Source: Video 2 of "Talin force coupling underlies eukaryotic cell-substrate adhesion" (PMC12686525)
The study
Talin is an adaptor protein that links integrin receptors to actin in animal cells, and it also exists in the amoeba Dictyostelium discoideum, which lacks canonical integrins. The authors compare amoeboid and mammalian talin, partly by putting amoeboid sequences into mouse fibroblasts that lack their own talin-1 and talin-2 (Tln1/2-/-).

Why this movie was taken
It is one of three matching live recordings of adhesion sites: cells with human talin-1 (Video 1), chimeric talin-A (this one) and chimeric talin-B (Video 3). Chimeric talin-A (chTalA) joins the head domain of human talin-1 to the rod domain of Dictyostelium talin-A. Green is the fluorescently tagged chTalA, which marks focal adhesions; the exact channel is not stated, but is probably the YPet of the sensor placed between head and rod. Single panel, live confocal imaging, cells on fibronectin-coated glass at 37 °C. The printed clock (h:min:s) runs from 00:01:20 to 01:49:20; frames seem to be about 80 s apart. Scale bar 10 µm.

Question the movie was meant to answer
How do the talin-labelled adhesions and the cell behave over time when the talin rod comes from the amoeba?

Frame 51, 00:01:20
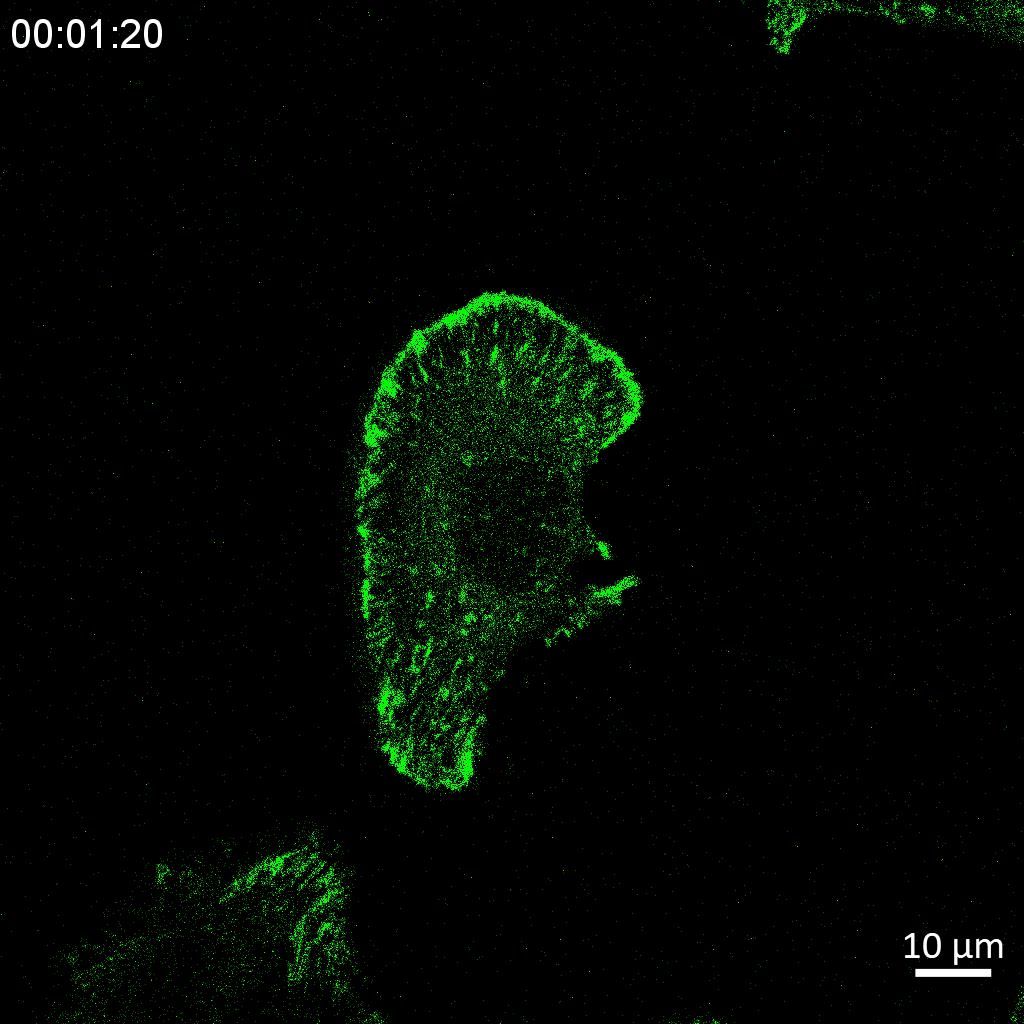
A fibroblast grips fibronectin through integrins, and talin makes that grip mechanical: its head binds and activates the integrin tail, while its rod binds actin and, in mammalian talin, unfolds under actomyosin pull to recruit vinculin. These cells lack both of their own talins, and without talin fibroblasts normally spread and adhere poorly. Any adhesions here therefore depend on chTalA, in which a human head engages integrin and an amoeboid rod must carry the load to actin. The movie tests whether that rod supports adhesions that assemble, mature and let go as the cell moves.

At the outset the chimera is clearly working as an adhesion protein. The central cell is spread over about 65 µm and polarised, with chTalA concentrated in a nearly continuous band along its broad, convex edge, probably nascent adhesions beneath a lamellipodium. Just behind lie short streaks pointing radially inward, as expected if actin pulls adhesions along its fibres. The narrower opposite end keeps its own adhesions, and the concave flank is pinned at pointed corners, suggesting contractile tension between anchor points. Diffuse chTalA, dimmer over the probable nuclear region, suggests an unbound pool. A neighbour carries longer, parallel adhesions. Direction of movement cannot be judged yet.

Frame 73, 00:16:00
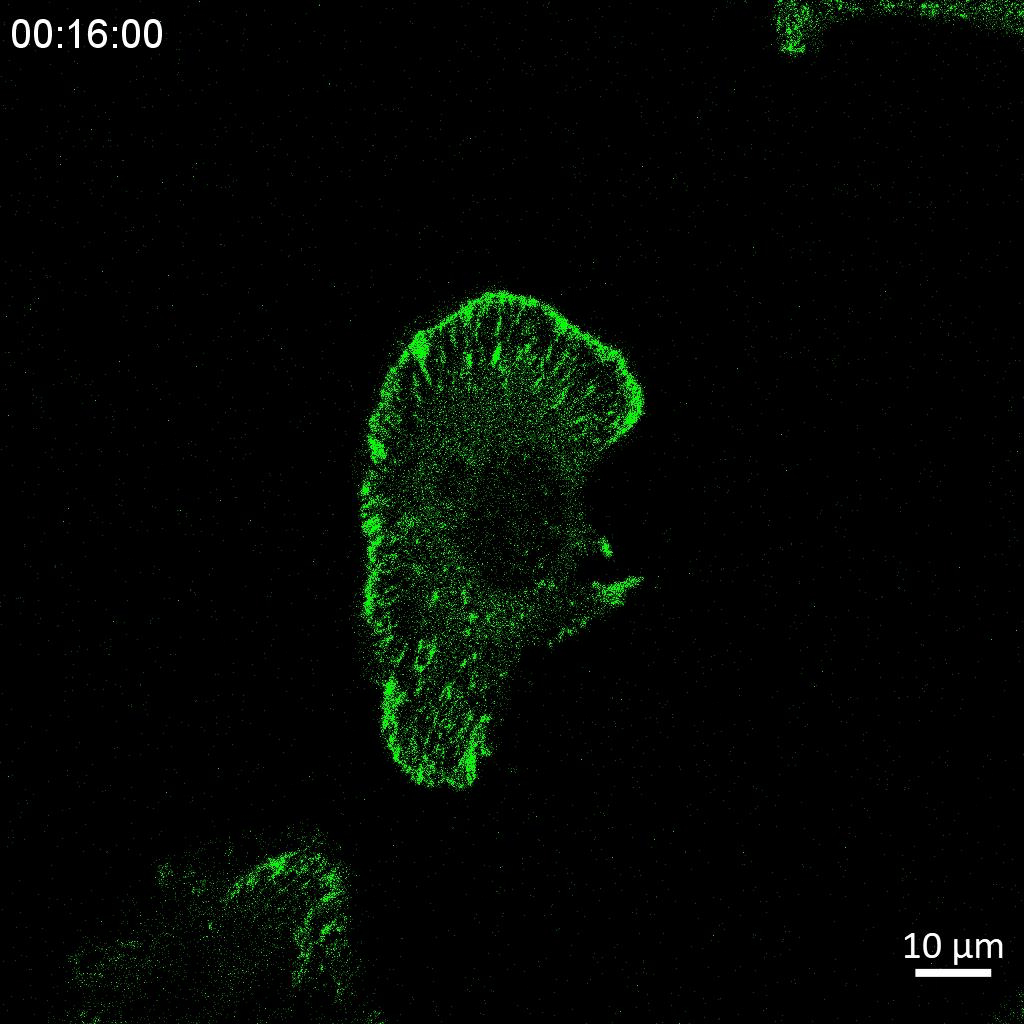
The cell holds its ground. Over nearly 15 minutes chTalA adhesions keep their pattern, and the convex edge does not advance by more than about a micrometre, a shift small enough to be stage drift. Several individual radial streaks behind that edge stay in place throughout, so the amoeboid rod supports adhesions lasting many minutes, although chTalA molecules may be exchanging within them.

Remodelling is local. The radial streaks stand out more clearly from the diffuse chTalA, and along the long flank the rim breaks up into more distinct patches. Both changes could reflect actin pulling adhesions into alignment, but force is not measured here. The adhesion at the concave corner broadens from a bar into a wedge yet does not let go.

The stationary rim weakens my earlier reading of nascent adhesions under a lamellipodium: it is either a stable peripheral adhesion belt or a zone where protrusion is balanced by retrograde flow.

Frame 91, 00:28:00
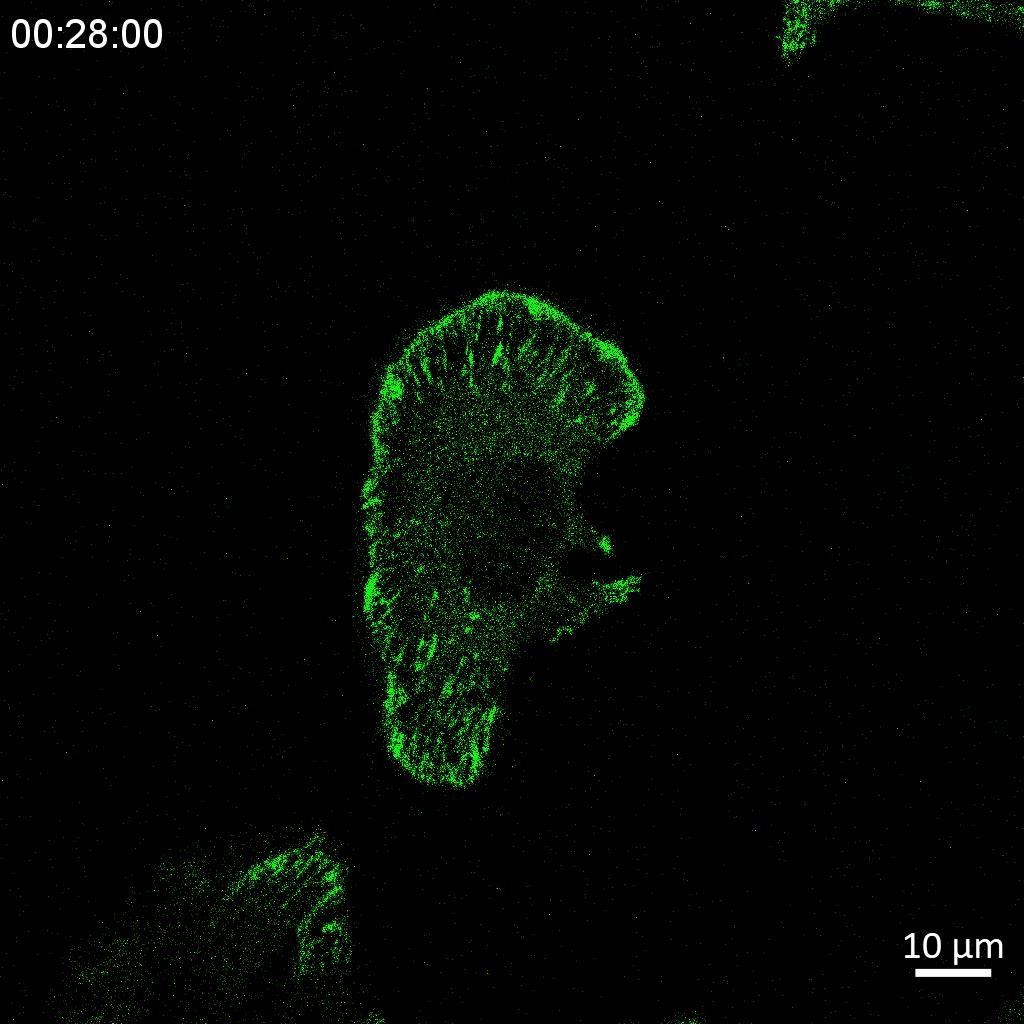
The cell stays in place while it rebuilds parts of its grip. Its convex edge does not measurably advance, and several radial chTalA streaks, including the strongest near the crown, persist in position. Seen since early in the movie, these now show that adhesions with an amoeboid rod can last close to half an hour.

The rim is more dynamic. A dense chTalA cluster on the shoulder of the convex edge holds until about 20 minutes, then fades, and by 22–24 minutes another stands roughly 7 µm further along the flank. That second place was already rich in chTalA in the first minutes and had faded since, so it is probably an adhesion zone filling again, by local disassembly and reassembly, rather than one anchored site sliding sideways; a ruffle concentrating membrane and chTalA there remains possible. Farther down the same flank, some patches thin out while one stays strong.

The wedge at the concave corner loses its sharp tip and resolves into a few finer streaks, yet still holds: probable rearrangement under tension rather than release.

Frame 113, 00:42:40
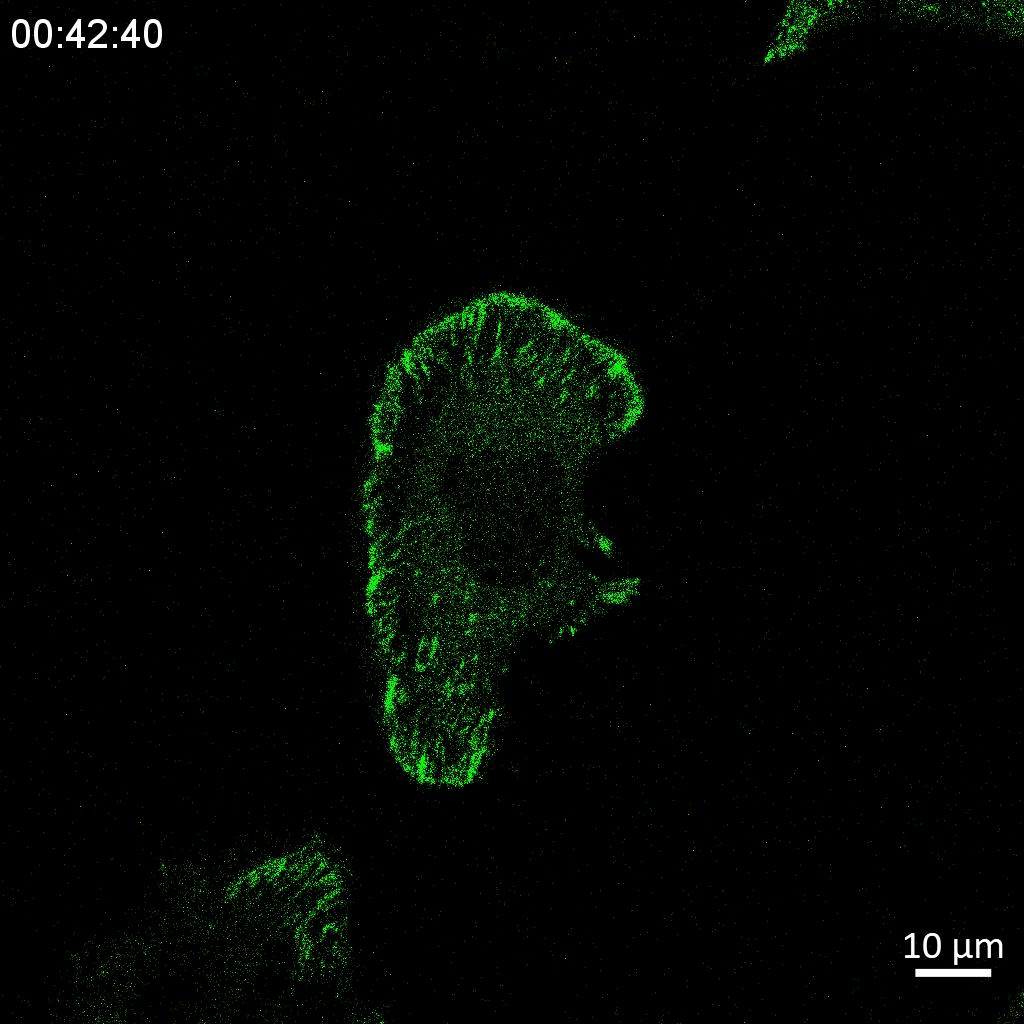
The cell keeps its footprint but renews more of its adhesions than it did before. The convex edge still does not advance, so assembly and loss of chTalA sites must roughly balance there. The strong radial streak near the crown persists to about 40 minutes but is weaker by the end, and several streaks beside it also lose contrast. Individual adhesions with the amoeboid rod are therefore long-lived but not permanent, although some dimming may be photobleaching.

The rim redistributes its chTalA among a few preferred places. The flank-side shoulder cluster drifts about 3 µm along the edge and loosens after about 32 minutes. Meanwhile a patch roughly 8 µm further along, already bright in the first 20 minutes, strengthens again, and a streak-like patch appears nearer the crown. On the opposite shoulder, toward the right lobe, a new cluster builds from about 33 minutes and becomes the densest on the convex edge. This pattern suggests recurrent adhesion assembly or edge activity at favoured sites, more than one zone travelling steadily in one direction.

The concave corner holds as compact parallel streaks, probably aligned along tensed actin. A neighbour's blunt corner extends by 2–3 µm into a point, so not every cell is stationary.

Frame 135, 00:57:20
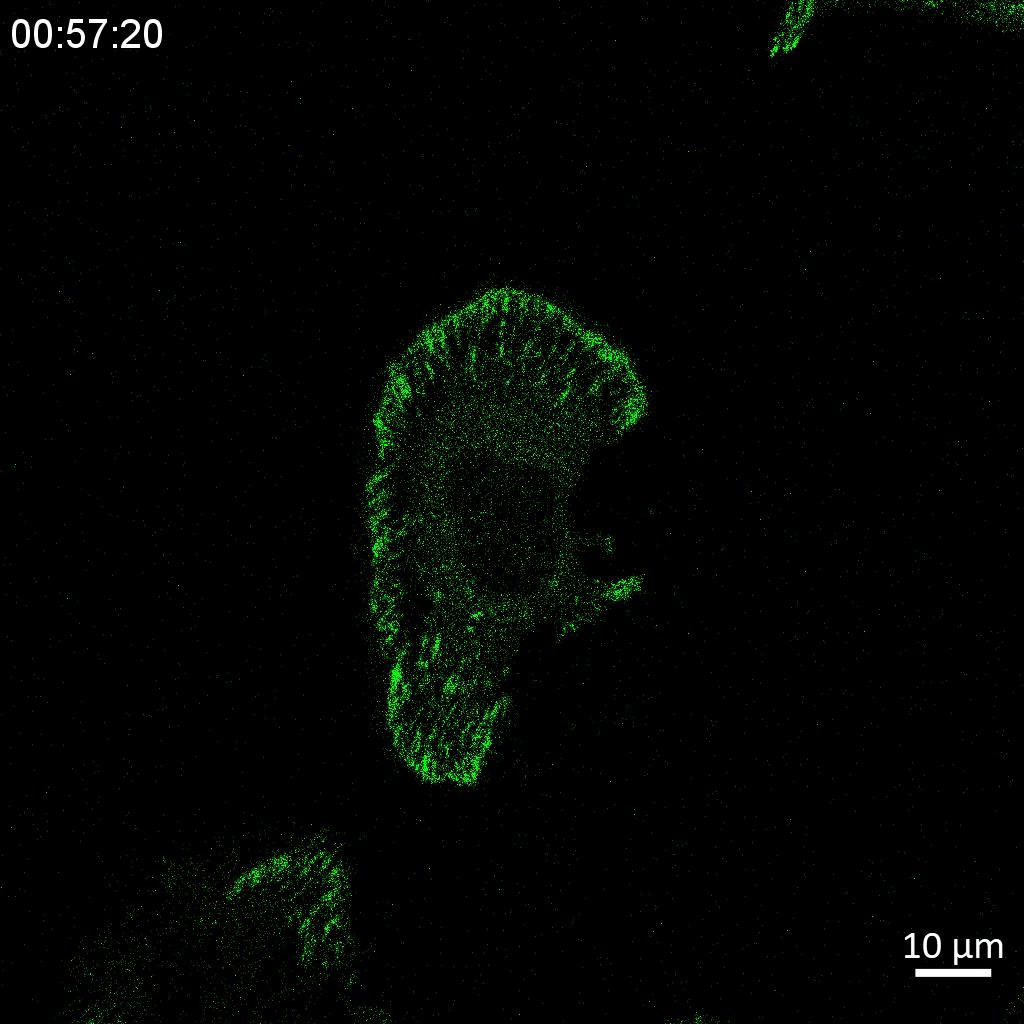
The cell now begins to let go of one anchor while holding its neighbours, the clearest selective loss of an adhesion so far. On the concave flank, the small chTalA site beside the pointed corner stays compact until about 48 minutes, weakens steadily from about 49, and by 57 keeps less than half its signal. The corner adhesion a few micrometres away loses only about a tenth, so photobleaching alone cannot explain the change. Whether tension, integrin release or altered actin attachment triggers it is unknown. The membrane follows only at the end: between about 54 and 57 minutes the spike of cell body behind the site thins to a narrow neck and the flank beside it draws in by 1–2 µm. The adhesion weakens before the edge moves, the order expected if contraction pulls on a failing anchor.

Along the convex edge, the footprint stays put. The flank-side shoulder refills with chTalA, strongest at about 50–52 minutes, then disperses; the dense cluster on the opposite shoulder lasts to about 53 minutes and also fades. Much of the rim and flank resolves into short, separate streaks, which suggests local turnover and alignment by actin rather than advance. The upper neighbour's pointed corner narrows into parallel streaks and pulls back by about 1 µm, so its earlier extension did not continue.

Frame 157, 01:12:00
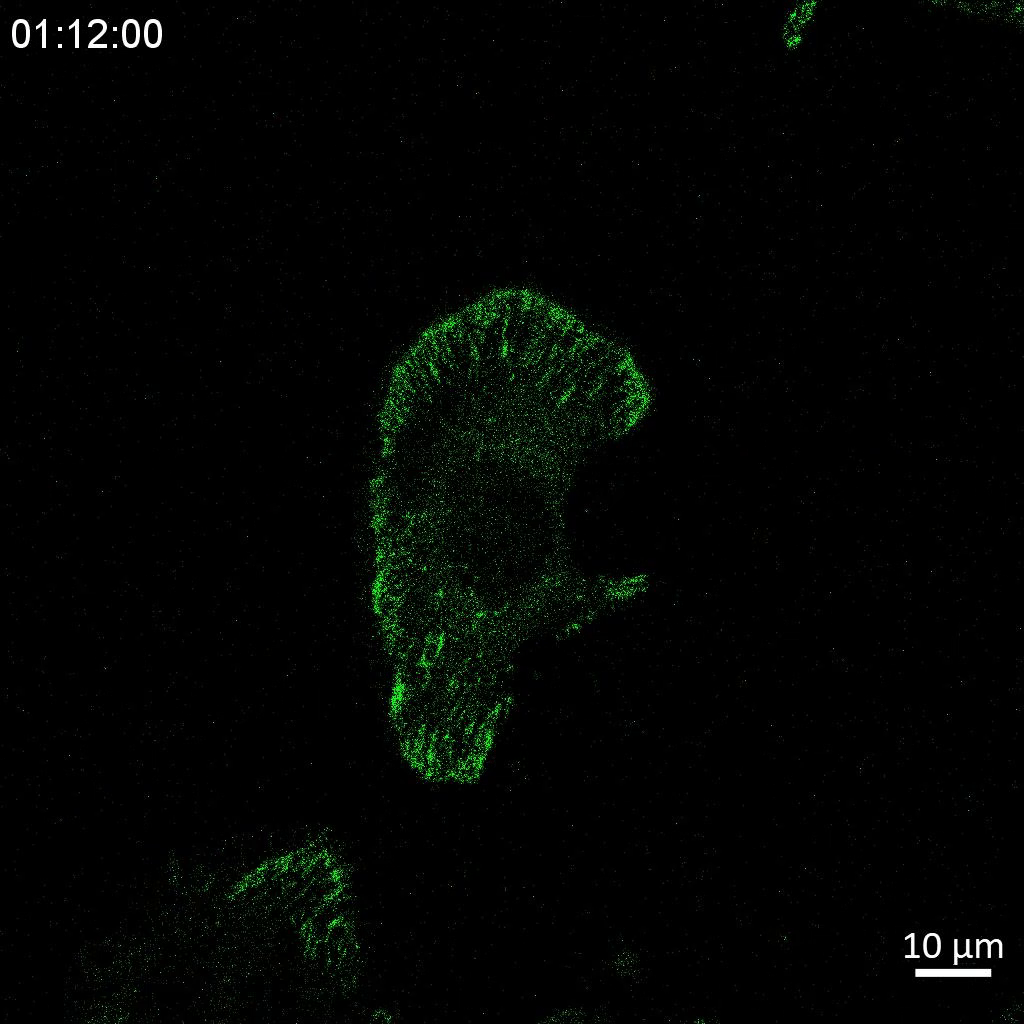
The cell tears free of its failing anchor and pulls that flank in. From about 57 to 01:07 the concave edge retracts by roughly 2.5–3 µm, more along the former spike. The neck to the chTalA site breaks at about 59–60 minutes, leaving a flecked remnant a few micrometres outside the cell that fades and is gone by 01:08. A stranded remnant suggests that, in part, the membrane or the link to actin gave way while some adhesion material stayed on the fibronectin. The edge then eases back outward by about 1 µm by 01:12, so the pull partly relaxes. It forms a smooth arc between the right-hand lobe and the remaining corner, the shape expected when cortical contractility spans two fixed anchors. The corner's parallel chTalA streaks hold and probably now carry the load.

Elsewhere the cell stays put. A radial streak near the crown and another behind the right side of the convex edge remain in place, while a site in the narrow end resolves into two parallel streaks. Long-lived and turning-over adhesions therefore coexist with the same amoeboid rod.

The upper neighbour's corner holds until about 66 minutes, then withdraws roughly 2 µm, with its tip blunter by 72. Probably adhesion at the tip is yielding to contraction, although chTalA remains there.

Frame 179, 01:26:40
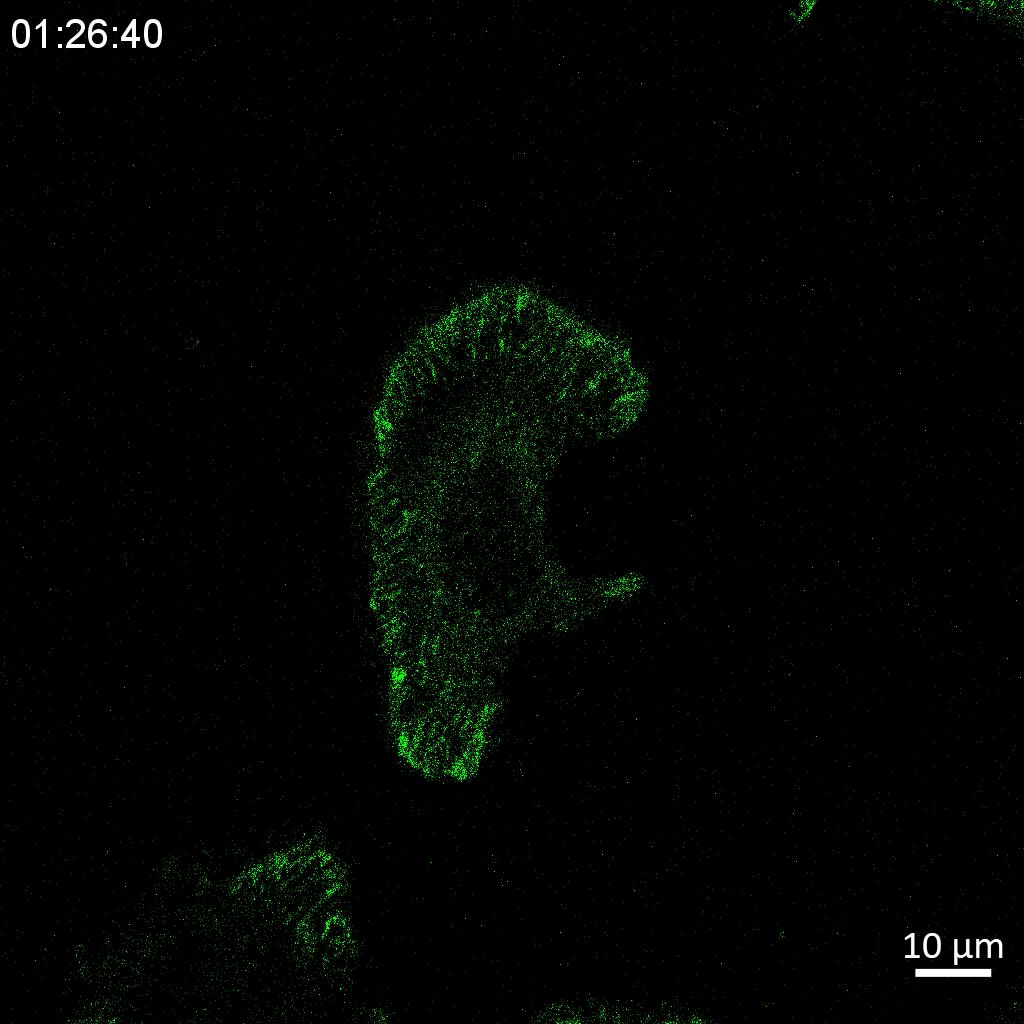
The cell now draws its freed concave flank inward a second time while the remaining corner anchor holds. The edge retracts in two steps, by about 1 µm between 01:17 and 01:20 and by about as much again after 01:25, and the corner stands out as a more distinct arm. ChTalA streaks stay almost fixed at its tip, while small sites along the arm's underside fade. The arc settled earlier was therefore not final: contraction probably pulls in the poorly anchored membrane, with the tip adhesion resisting. The chTalA-poor zone over the nucleus narrows at the same time, its crown-side part from about 14 to 9 µm, so the nucleus is probably being squeezed or reoriented as the cell body narrows.

On the opposite flank, the rim resolves from about 01:16 into short, oblique streaks, probably as adhesions align with actin, and one site there brightens. The strong elongated chTalA patch near the narrow end persists but shrinks to a compact spot by 01:26, and the paired streaks beside it weaken. The right lobe's dense rim also loosens after about 01:21. Some overall dimming could be bleaching, but such uneven change indicates local turnover.

The upper neighbour's corner withdraws another 3 µm or so, mostly after 01:21, carrying its chTalA with it.

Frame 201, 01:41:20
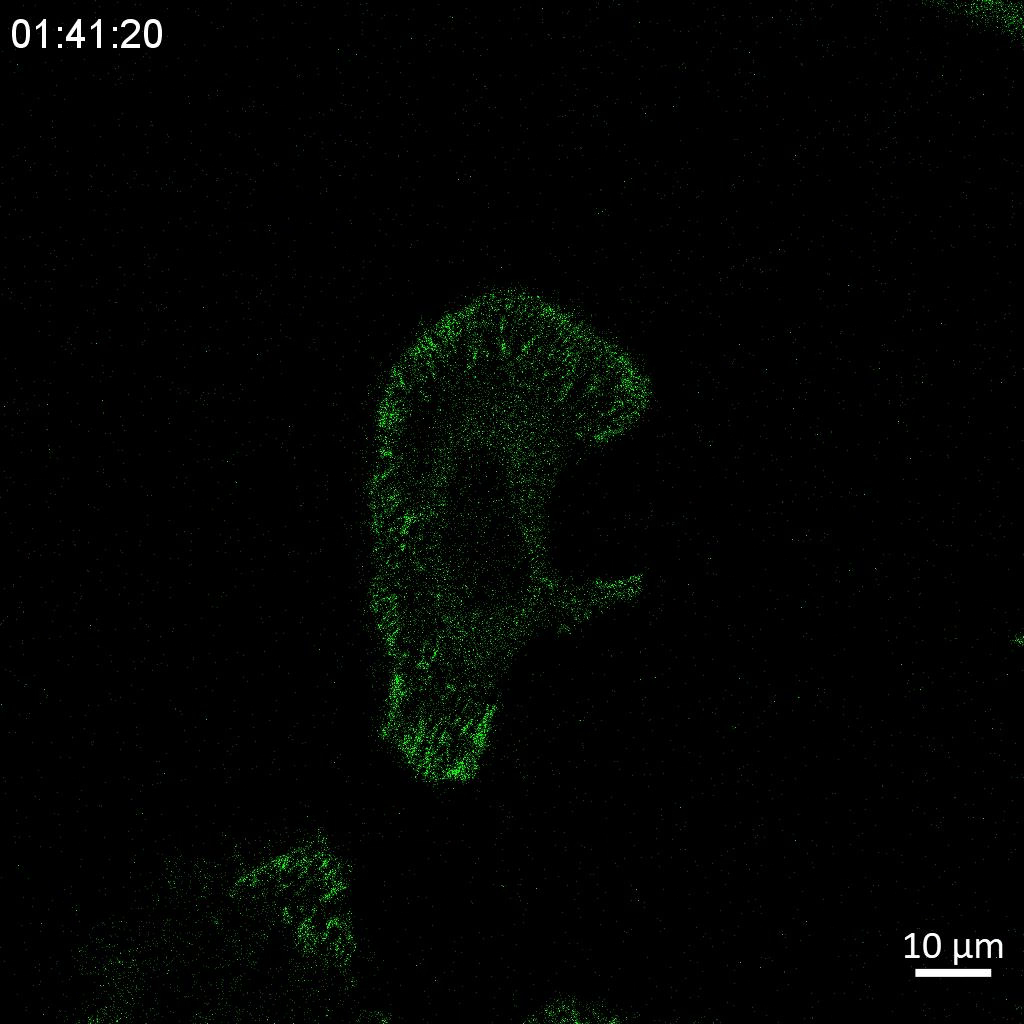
The cell keeps its concave-side anchor and reshapes its grip at the narrow end and right lobe. The flank finishes retracting by about 01:29, a further 1 µm in, and then eases outward by slightly less, while chTalA streaks remain at the arm's tip, so pull and adhesion there are probably near balance again. The nuclear zone continues to narrow into an oval about 10 µm across, lying along the cell's long axis, as expected when a cell body narrows between its two ends.

The compact chTalA spot near the narrow end persists to about 01:30, then gives way to an elongated streak along the edge. The outer corner just beyond it spreads outward by roughly 1.5 µm, and the end fills with clearer parallel streaks. Local protrusion probably lets new adhesions form and align with tensed actin, so the earlier shrinking of the patch was remodelling rather than loss of grip.

A new chTalA bar assembles from about 01:32 along the underside of the right lobe, facing the arm across the gap, and gathers into a compact site there. The rest of the convex edge stays in place while radial streaks persist behind it. The rim at the crown fades, but general dimming makes bleaching a likely contributor. The upper neighbour's corner has left the field by about 01:29, probably completing its withdrawal.

